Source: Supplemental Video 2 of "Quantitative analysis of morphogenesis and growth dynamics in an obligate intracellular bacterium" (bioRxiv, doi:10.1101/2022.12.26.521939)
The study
The authors develop quantitative methods to study cell wall composition, shape, division and growth of Rickettsia parkeri, a bacterium that lives free in the cytoplasm of its host cells.

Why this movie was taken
It is part of an imaging-based population growth assay. Human lung epithelial A549 cells were infected for 24 h before imaging with R. parkeri producing cytoplasmic GFPuv; no drug is mentioned. Green is the GFP channel and reports the bacteria; host cells carry no marker. Single panel; Video 1 is the phase-contrast counterpart. Plate reader, 20x objective, 33 °C, 5% CO2. The method stitches 9 fields, with 10 slices focus-stacked and the background flattened. Images every 3 h, for about 55 h according to the text. The clock (top right) starts at 0:00:00; the last stamp is hard to read, apparently 93:00:33, which disagrees with the text. The scale bar label is unreadable and the bar differs in length between first and last frames, so magnification may change.

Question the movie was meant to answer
How does the GFP signal in the infected culture behave over time, and where is it found?

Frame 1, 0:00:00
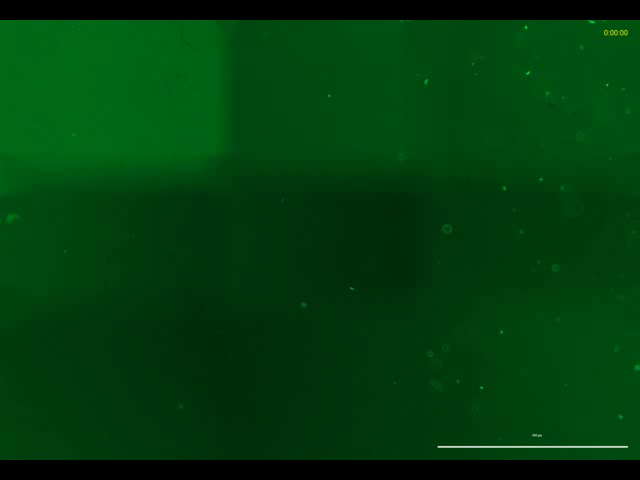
Rickettsia parkeri can grow only inside a host cell, here A549 lung epithelial cells, because it depends on host cytosol for dozens of metabolites it cannot make (PMC5615194). From other work, the bacterium induces its own uptake, breaks out of the vacuole, divides by binary fission in the cytosol with a doubling time of about 5 h, and uses actin-based motility to push into neighbouring cells (PMC11796396). Each bacterium carries GFPuv in its own cytoplasm, so total signal should follow bacterial number as long as expression per cell stays steady, and its pattern should show whether infection stays in clusters or spreads. The unmarked host cells are essentially invisible here. In the companion phase-contrast movie they are flat and attached, in branching sheets with bare gaps, so ground without signal need not contain host cells.

After 24 h of infection, the bacterial population is still small and patchy. Only scattered bright specks stand out, more of them toward one side of the culture, and most of the area has no resolvable signal. The compact specks are probably single bacteria or small groups inside individual host cells, though at 20x some could be autofluorescent debris. The faint rings are larger than a bacterium and are more likely rounded or dying host cells, or out-of-focus material. The broad blocks of differing brightness are background differences between stitched fields, not infection, so growth must be judged from discrete foci.

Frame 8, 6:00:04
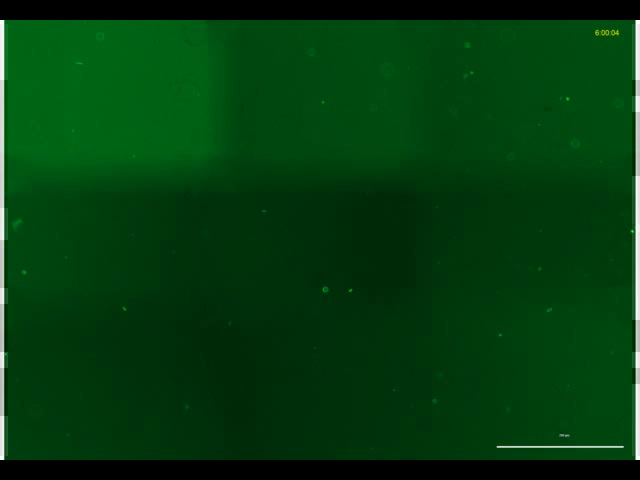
The *R. parkeri* population shows no clear net growth over these six hours. Discrete foci remain sparse, with no focus expanding into a cluster. With a doubling time of many hours, the bacteria may have divided about once or less, and one extra rod inside a host cell would be hard to resolve at 20x.

Several small foci stay in nearly the same place, including the short bright one near the centre of the culture, as expected for bacteria held inside attached A549 cells, though stuck debris would also stay put. Most of the specks and rings crowded along one side at the start are gone by 3 h, and rings appear elsewhere. Loss and relocation that fast suggest loose material, probably detached host cells or fragments, rather than bacteria dying or spreading cell to cell. The earlier one-sided patchiness was therefore probably not a stable infection pattern, and the fixed foci are the better ones to follow for growth.

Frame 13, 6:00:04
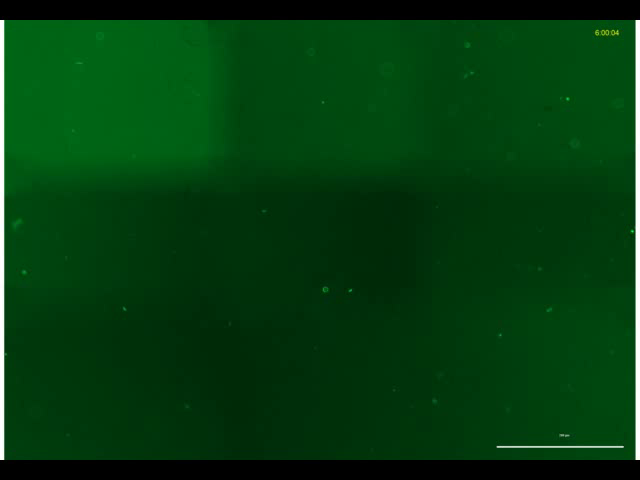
No biological time has passed: the clock still reads 6:00:04 and every focus keeps its position, so this is the same sample of the *R. parkeri* population shown again. The slight softening of the faintest specks comes from video compression and should not be read as bacteria losing GFPuv or dying.

The lack of change therefore says nothing more about bacterial growth or movement. It adds no evidence that the fixed foci are bacteria held inside A549 cells, because stillness within one time point is guaranteed. The population remains as last described, with sparse foci and no resolvable cluster. The next 3 h time point will be the next real test of whether any focus brightens or enlarges, as bacteria multiplying in host cytosol should.

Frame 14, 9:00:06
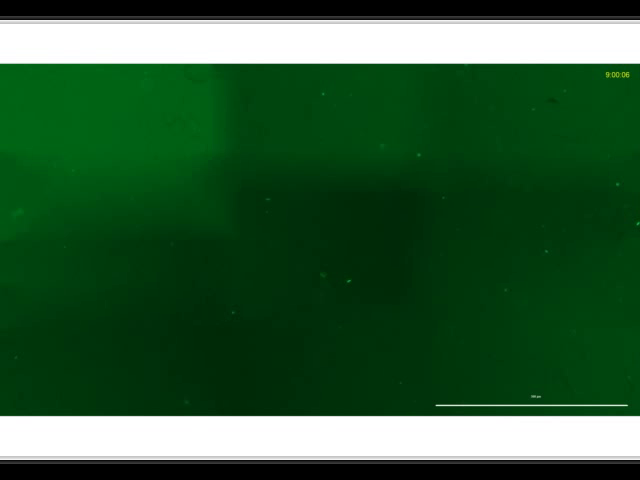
By 9 h, *R. parkeri* has still not expanded visibly. The frame now covers less of the culture above and below, so foci lost at those edges do not count as dead bacteria. Within the shared area, the short bright focus near the centre and another toward the upper left of centre persist without becoming clusters. They remain the best candidates for bacteria inside attached A549 cells, probably still too few to resolve any division.

Most other signals come and go. Two bright foci on the left side vanish, a few new points appear toward the right, and the ring beside the central focus becomes a faint, diffuse patch. Such turnover probably reflects loose cells or debris drifting or leaving focus. Infected cells detaching, or bacteria moving within them, could also remove foci, and with the A549 cells unmarked these cannot be separated. The brightened block at left is uneven background between stitched fields, not GFPuv from bacterial growth.

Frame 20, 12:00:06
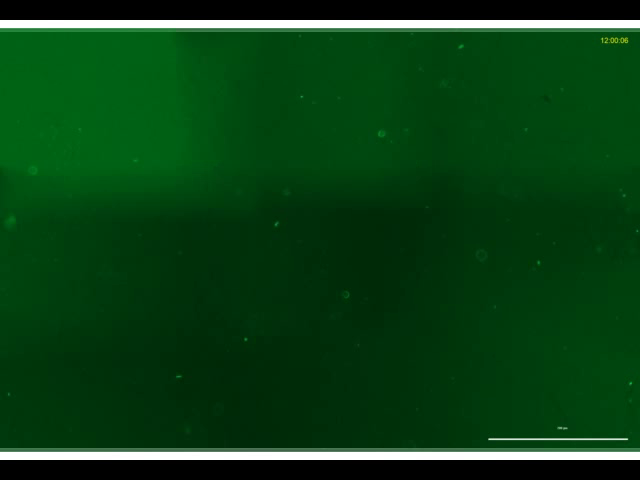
Discrete signal is at most slightly more plentiful at 12 h, but one focus may be showing *R. parkeri* division directly. The compact focus toward the upper left of centre, present at 6 and 9 h, is now brighter, longer and almost double, as expected if a bacterium in host cytosol has divided about once and the daughters still lie end to end. A chance replacement by another focus cannot be excluded, because few landmarks persist to align the frames.

Elsewhere the new signal is unlikely to be growth. Isolated short foci and several rings, including one right of centre, appear away from older foci, and none forms a cluster. This probably reflects rounded or detached host cells and fragments settling or coming into focus. Foci near the upper edge lie in newly included area, so they are not population gains.

The short bright focus near the centre was another bacterial candidate, but that now looks weaker: no such focus remains there, and a ring lies near its expected position. It may have moved, defocused or been loose material.

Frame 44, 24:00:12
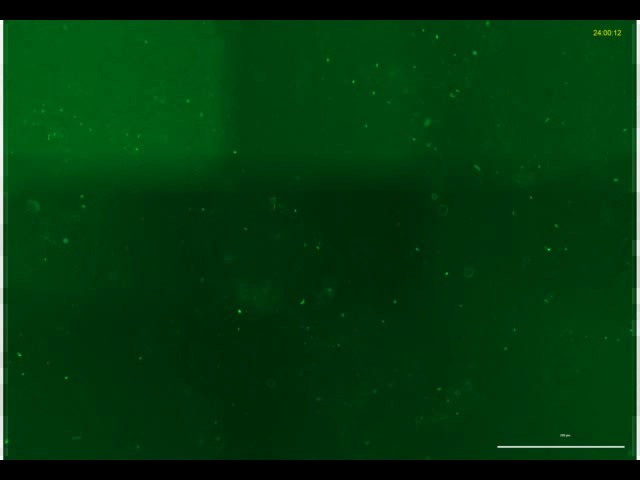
The *R. parkeri* population is now probably expanding visibly. GFPuv-bright foci across the shared area roughly triple between 12 and 24 h, from about 30 to about 90, with most of the rise after 18 h. Slow exponential growth would look like this: early doublings go unnoticed, then later ones add many resolvable foci. Better focus could still reveal some bacteria that were already present.

One probable founder shows how the gain arises. The double focus toward the upper left of centre is a bent, jointed streak at 15 and 18 h, then a loose row of separate spots at 21 h, with several foci around the same place at 24 h. This looks like bacteria dividing end to end in host cytosol and then moving apart, probably by actin-based motility, though identity across 3 h steps rests on position alone.

The gain elsewhere is also mainly separate specks, some in loose groups at upper left and lower right of centre, rather than compact bright masses. Daughter bacteria may be dispersing through cytosol or into neighbouring cells, but cell borders are unmarked and no crossing is seen. The few remaining rings are still probably rounded host cells.

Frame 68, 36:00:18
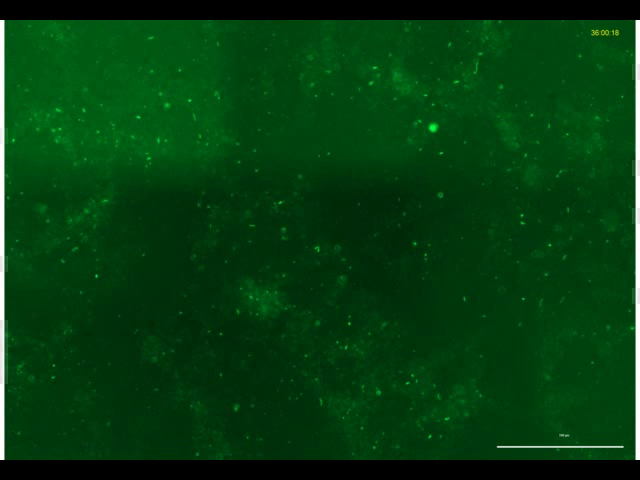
The *R. parkeri* population is now expanding clearly. GFPuv-bright foci increase about fourfold from 24 to 36 h, rising at every 3 h step, as expected when bacteria divide exponentially in host cytosol about every 5 to 6 h. Such a sustained rise makes better focus an unlikely explanation for the gain called probable at 24 h.

Infection is also becoming patchy. Hazy, speckled areas below centre, at lower right of centre and toward the upper right brighten roughly in place, and the one just left of centre was already faintly present at 24 h. These are probably A549 cells or neighbouring groups filling with bacteria, many out of focus or too close to resolve. The individual foci do not stay put: only about one in ten is found in the same place 3 h later. Bacteria, or the host cells carrying them, are therefore moving between images, as actin-based motility in living cells would allow, though cell-to-cell passage is not seen.

The round body at upper right of centre is already a faint spot at 24 h and brightens steadily at every step. It is about 10 µm across, far larger than a bacterium, perhaps a rounded host cell packed with bacteria or an autofluorescent dying cell.

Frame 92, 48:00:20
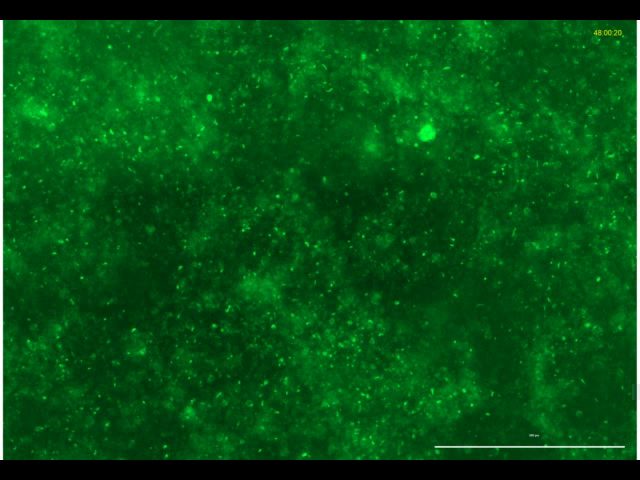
The *R. parkeri* population is now in its steepest rise so far. GFPuv signal above background grows about fivefold between 36 and 48 h, which is a doubling roughly every 5 h. Separate foci also multiply at every 3 h step, so the gain is in bacterial groups and not merely brighter expression, though most foci look several micrometres long and may hold more than one bacterium. Landmarks keep roughly their spacing, so the longer scale bar does not reflect a zoom that could explain it.

Infection first intensifies in the existing patches: the arc at upper right and the area below centre brighten through 45 h. By 48 h foci also fill much of the sparse ground between them, blurring the patch borders. This fits bacteria dividing in host cytosol and spreading into neighbouring A549 cells, probably by actin-based motility, and about nine in ten foci still change place between images. In the companion phase-contrast movie, clusters of A549 cells round up between 42 and 48 h, so shifting host cells could also carry bacteria.

The round body enlarges to about 25 µm and becomes lobed, making a rounded host cell packed with bacteria more plausible than static debris, although glare exaggerates its size. Sparse areas remain, so infection is not uniform.

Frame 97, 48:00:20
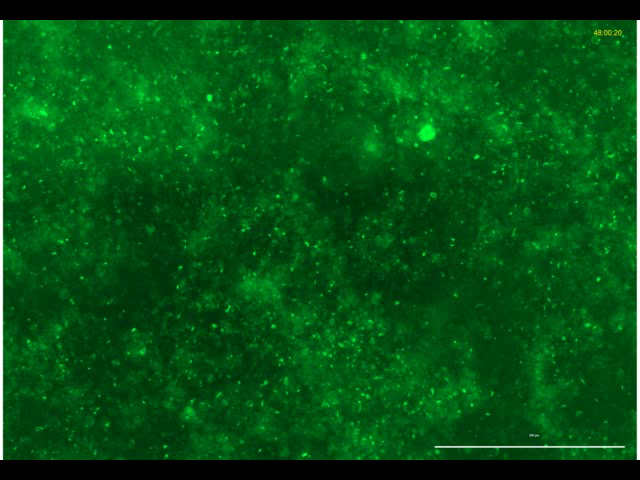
The *R. parkeri* population has not advanced, because this is the same 48 h time point shown again: the clock is unchanged, and the GFPuv-bright rods, the infected patches and the lobed round body all keep their positions. Slight softening of the faintest specks and haze in the sparser area at left is video compression, not bacteria dimming or host cells being cleared.

The repeat therefore says nothing new about division or spread into neighbouring A549 cells. It does show how little the picture varies when the biology is fixed, and the rise in rod number up to 48 h is far larger than that, which supports reading it as real population growth. Whether the bacteria keep multiplying, or slow as infected host cells fill or die, can only be judged at a later time point.

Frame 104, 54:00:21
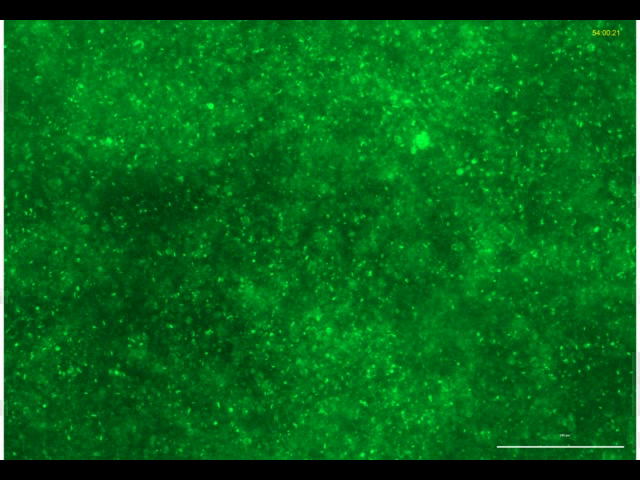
The *R. parkeri* population makes its largest gain so far and then begins to slow. GFPuv signal above background rises by about half from 48 to 51 h, but only by about a fifth from 51 to 54 h, well below a doubling every 5 h. Between the older patches, the sparse ground right of centre and toward the lower right fills with short foci and haze, much of it by 51 h. An area left of centre stays darker yet gains foci, so bacteria there are probably fewer or host cells sparser.

The slowdown coincides with a change in the hosts. In the companion phase-contrast movie nearly all A549 cells are shrunken and rounded by 51 to 54 h, though most stay in place, and some rounded cells or fragments drift into the bare gaps. The filling of sparse ground may therefore include displaced infected cells as well as bacteria passing into neighbours; no crossing is seen. Haze now rises more than discrete foci, probably from crowded or out-of-focus bacteria in thickened, rounded cells, and GFPuv leaking from lysed bacteria could add to it.

The lobed round body stops enlarging and now has small round bodies beside it. This fits an infected host cell blebbing or breaking up, but without a host marker that is a guess.

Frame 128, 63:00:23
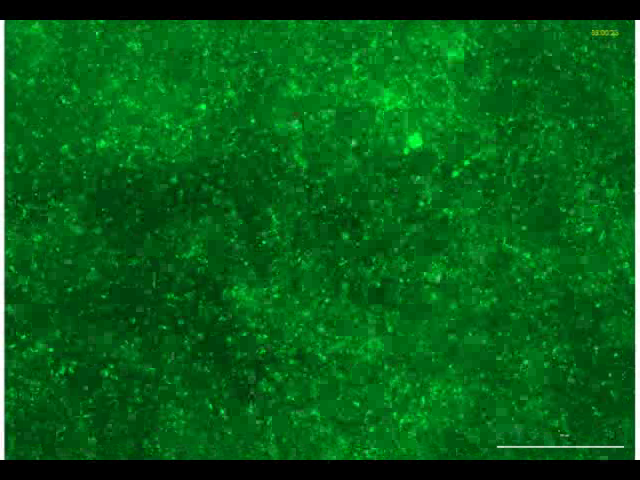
The *R. parkeri* population has stopped its net growth. GFPuv signal peaks at 54 to 57 h and then slips at 60 h and again by the end of this interval, and the number of foci is level from 54 to 60 h. At the earlier pace it would have doubled. Overlapping bacteria could hide some divisions from a count, but not from total signal. Compression smears small foci at the last point, so their thinning there is not bacterial loss.

The foci are also ceasing to move. Nearly half of the brightest now keep their place over 3 h, against about one in ten during growth. In the companion phase-contrast movie the rounded A549 cells likewise stop shifting over the same hours. Actin-based motility needs a working host cytoskeleton, so dying hosts would explain both the arrest of movement and the end of growth, although motility is not imaged directly.

Infection stays uneven: signal remains richest at upper right of centre and below centre, and weaker left of centre. The haze right of centre thins only slightly at 57 h as small foci there become clearer, which favours a focus effect over leaked GFPuv. The lobed body persists without fragmenting further, which weakens the idea of a host cell actively breaking up.

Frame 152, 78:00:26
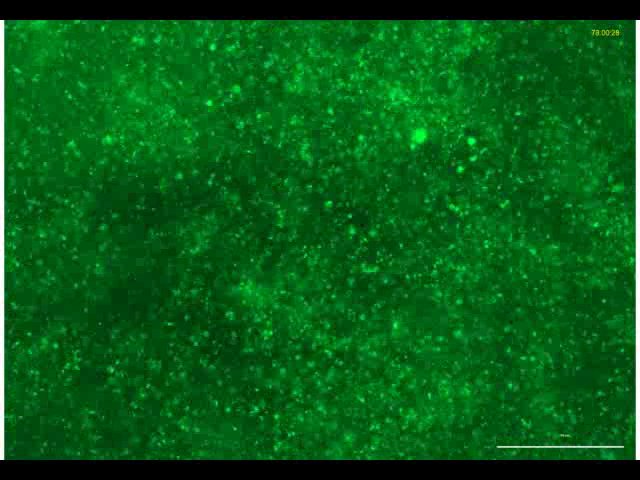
The *R. parkeri* population has ended its expansion and its total GFPuv signal is drifting down. Signal above background falls by roughly a tenth from 63 to 75 h and is then level to 78 h, whereas earlier intervals of similar length brought several doublings. The loss comes mainly from the richest patches, at upper right and below centre, while the dim area left of centre barely changes. Bacterial loss, dimming of GFPuv, a focus change or background drift could each contribute, and stable GFPuv means that persistent signal does not prove life. Compression erases small foci around 69 to 72 h, so that apparent dip in their number is not bacterial death.

The foci are now largely fixed. Many of the bright ones seen at 57 h are still in the same place at 78 h. In the companion phase-contrast movie the A549 cells are shrunken, rounded and almost motionless, so they are probably dead or dying, and bacteria in them would lack both metabolites and the actin machinery for spread. Some foci appear as rounded dots, though blurring could do the same.

The lobed body persists, and another bright round body appears to its right by 69 h, possibly a dying infected cell or fragment.

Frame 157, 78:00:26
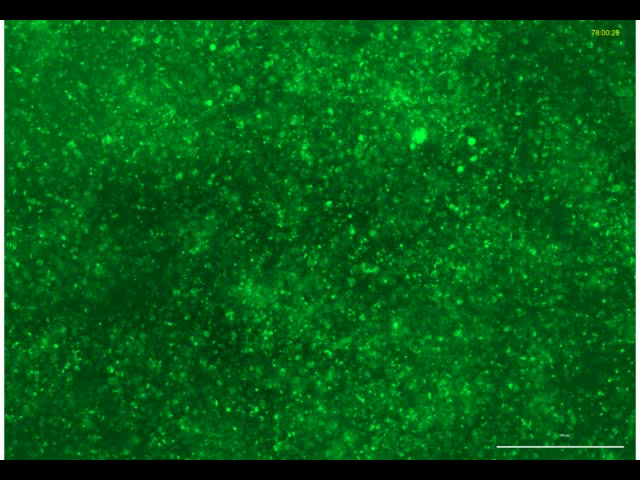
The *R. parkeri* population has not changed, because this is the same 78 h time point: the clock has not moved, and the larger foci, the lobed round body and the bright bodies to its right hold their positions. The many extra GFPuv-bright specks appear all at once as compression clears, so they are bacteria already present, not a burst of division.

The clearer view does refine the state of the infection. Small foci also dot the dim area left of centre, at only slightly lower density than elsewhere, so host cells there carry bacteria too. Many foci at upper left and lower left now look like short streaks or small clusters, so the suggestion that bacteria were rounding up is weakened; blurring explains at least part of it.

The clear view also firms up the plateau. Compression hides small foci but hardly alters total signal, which is the same in both views, and the number of foci seen here, about 2,000 in the shared area, matches the equally clear 60 h view. Eighteen hours without a gain would have been more than three doublings at the earlier pace, so net growth has stopped or is balanced by loss.

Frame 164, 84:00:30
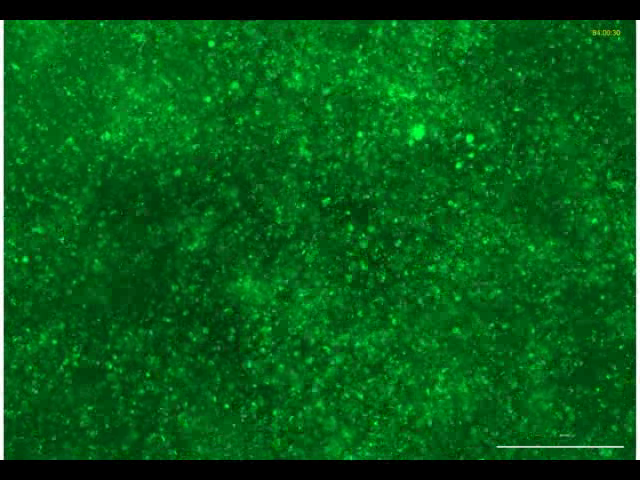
The *R. parkeri* population shows no net growth from 78 to 84 h: total GFPuv signal is flat, foci are no more crowded at 81 h, and no new patch or filled gap appears by 84 h. Six hours would be about one doubling at the pace seen between 36 and 48 h. Compression again smears small foci, especially around and below the centre, so their thinning is not loss. The cause is probably failing A549 cells: in the companion phase-contrast movie they remain shrunken, rounded and motionless.

The infection pattern is also holding. Signal stays rich at upper right of centre and below centre and weaker left of centre. The bright upper left is mostly uneven background between stitched fields, since GFPuv there has risen no more than in the dim area. About two in three of the bright foci keep their place at each 3 h step, so bacteria are not evening out between host cells. The lobed body and the bright bodies to its right persist in the same arrangement, with no further break-up. Stable GFPuv can outlast bacterial division, so lasting signal shows that bacteria or their remains are retained, not that all are viable.

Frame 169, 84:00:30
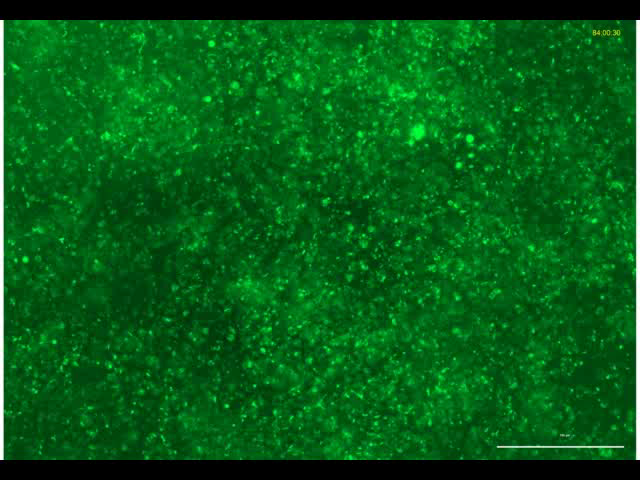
The *R. parkeri* population has not changed, because this is the same 84 h time point. The lobed body, the bright bodies to its right and the larger foci all hold their positions. The many small GFPuv-bright foci that sharpen together at and below the centre are bacteria that compression had hidden, not new divisions or a burst of spread.

The clearer view shows that bacteria are still abundant late in infection. Many appear as separate short foci or small clusters, even in the darker ground just right of centre, so the infection has not collapsed into a few bright masses or host fragments. Small foci also dot the dimmer area left of centre, so bacteria are present there too, at somewhat lower density.

With small foci visible again, their number is no higher than in the clear 78 h view, and total signal is the same. That supports a plateau and not hidden growth, but retained GFPuv cannot show whether individual bacteria still divide and are replaced, or have simply stopped.

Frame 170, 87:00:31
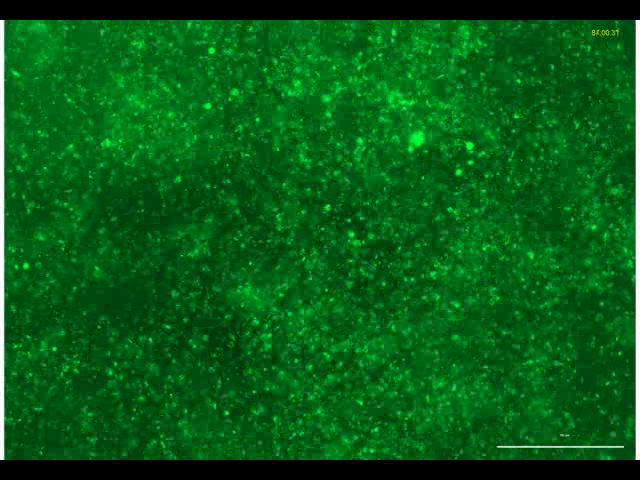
The *R. parkeri* population shows no growth or loss between 84 and 87 h: total GFPuv signal is unchanged, consistent with a plateau late in infection. Signal stays rich at upper right of centre and below centre and weaker left of centre, while the bright upper left is largely stitched-field background. Some small foci are smeared by compression, so their apparent thinning around the centre is not bacterial death.

The foci are strikingly stable. The lobed body, the three bright bodies to its right and several small clusters near the centre shift together with the whole field, keeping their spacing, and about seven in ten of the brightest foci keep their place, against one in ten while the population was growing. In other work, *R. parkeri* moves through host cytosol and into neighbouring cells on actin tails (PMC11796396), so motile bacteria should rearrange within 3 h. These foci are therefore more likely non-motile bacteria held in dead or dying A549 cells. The companion phase-contrast movie shows rounded cells that stay in place, which also argues against widespread detachment. Stable GFPuv leaves bacterial viability open.

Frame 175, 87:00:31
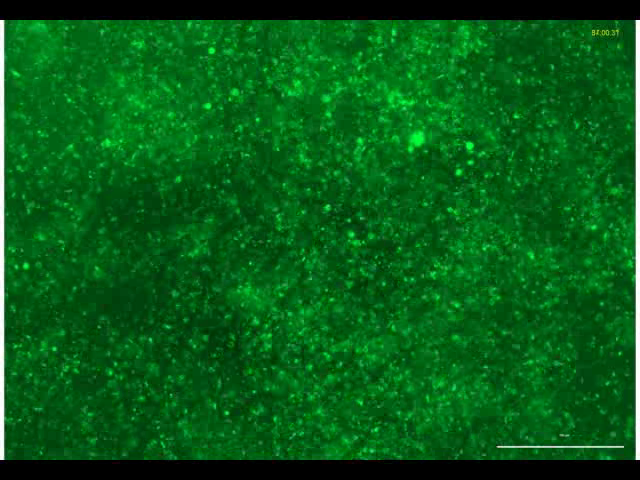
The *R. parkeri* population has not changed, because this is the same 87 h time point. The lobed body, the three bright bodies to its right and the small GFPuv-bright foci around the centre all keep their positions and brightness, so the stillness adds nothing to the case that the foci are non-motile bacteria held in host remnants.

Unlike the repeated views at 78 and 84 h, this one reveals no extra foci: those around and below the centre remain smeared by compression, so a count of bacteria would be too low here. Total signal is less affected and matches the 84 h level, so the reading of no net growth or loss since 84 h stands on that, not on visible foci. The coarse pattern also holds: GFPuv is retained in the rich patches and is weaker left of centre.

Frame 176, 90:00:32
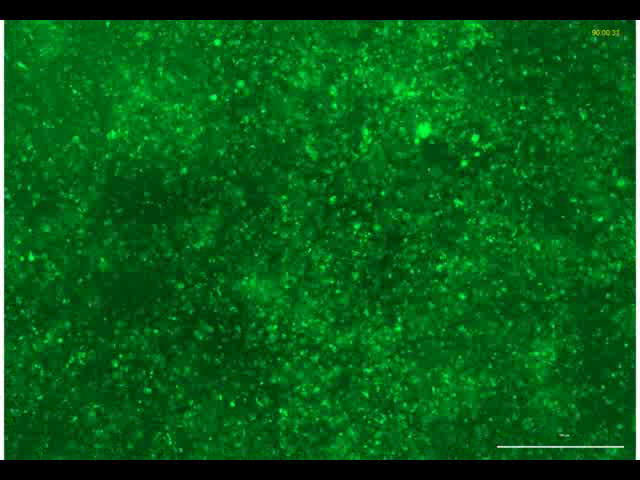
The *R. parkeri* population shows no growth, loss or spread from 87 to 90 h, with total GFPuv signal level. The lobed body, the bright bodies to its right and the small GFPuv-bright clusters near the centre shift together with the field, keeping their spacing and roughly their size. Most bright foci have now held the same arrangement for six hours, which strengthens the view that they are attached infected A549 cells, their remnants or non-motile bacterial groups. Six hours would have doubled the population at its earlier pace, so net division has stopped, whatever single bacteria are doing.

The wider pattern is also retained: rich signal at upper right of centre and below centre, and a dimmer area left of centre. Rounded A549 cells likewise stay in place in the companion phase-contrast movie, so host cells appear to fail without widespread detachment. Compression now flattens small foci into blocks, including a dark square beside the lobed body, so those gaps are not cleared host cells. Stable GFPuv again leaves viability open.

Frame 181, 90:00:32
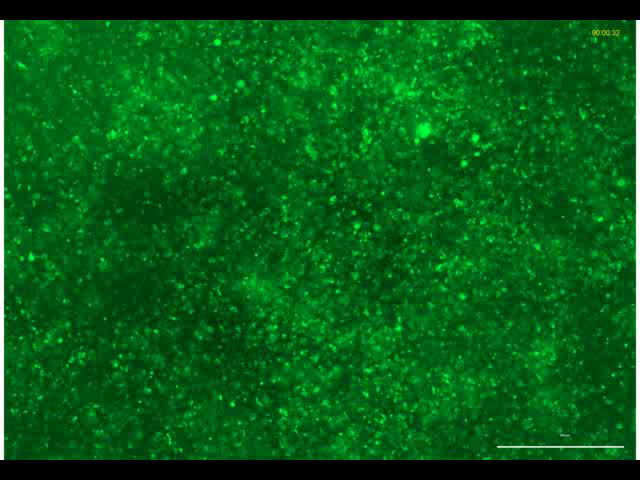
The *R. parkeri* population has not changed, because this is the same 90 h time point: the lobed body, the bright bodies to its right and the larger GFPuv-bright clusters all hold their positions. The small foci that sharpen together across the culture are bacteria hidden by compression, not new divisions or spread.

The clearer view supports reading the flat gaps as lost detail and not cleared host cells. The hard-edged square beside the lobed body softens into ordinary speckled ground, and faint foci emerge around the dim area left of centre. That area still stays darker than its surroundings, so fewer bacteria are probably present there even this late.

Separate small foci remain abundant between the rich patches, as in the clearer 84 h view, so nothing suggests the infection collapsing. Their number is no higher than at 84 h and total signal is level, so the net plateau holds, but stable GFPuv cannot show whether these bacteria are alive.

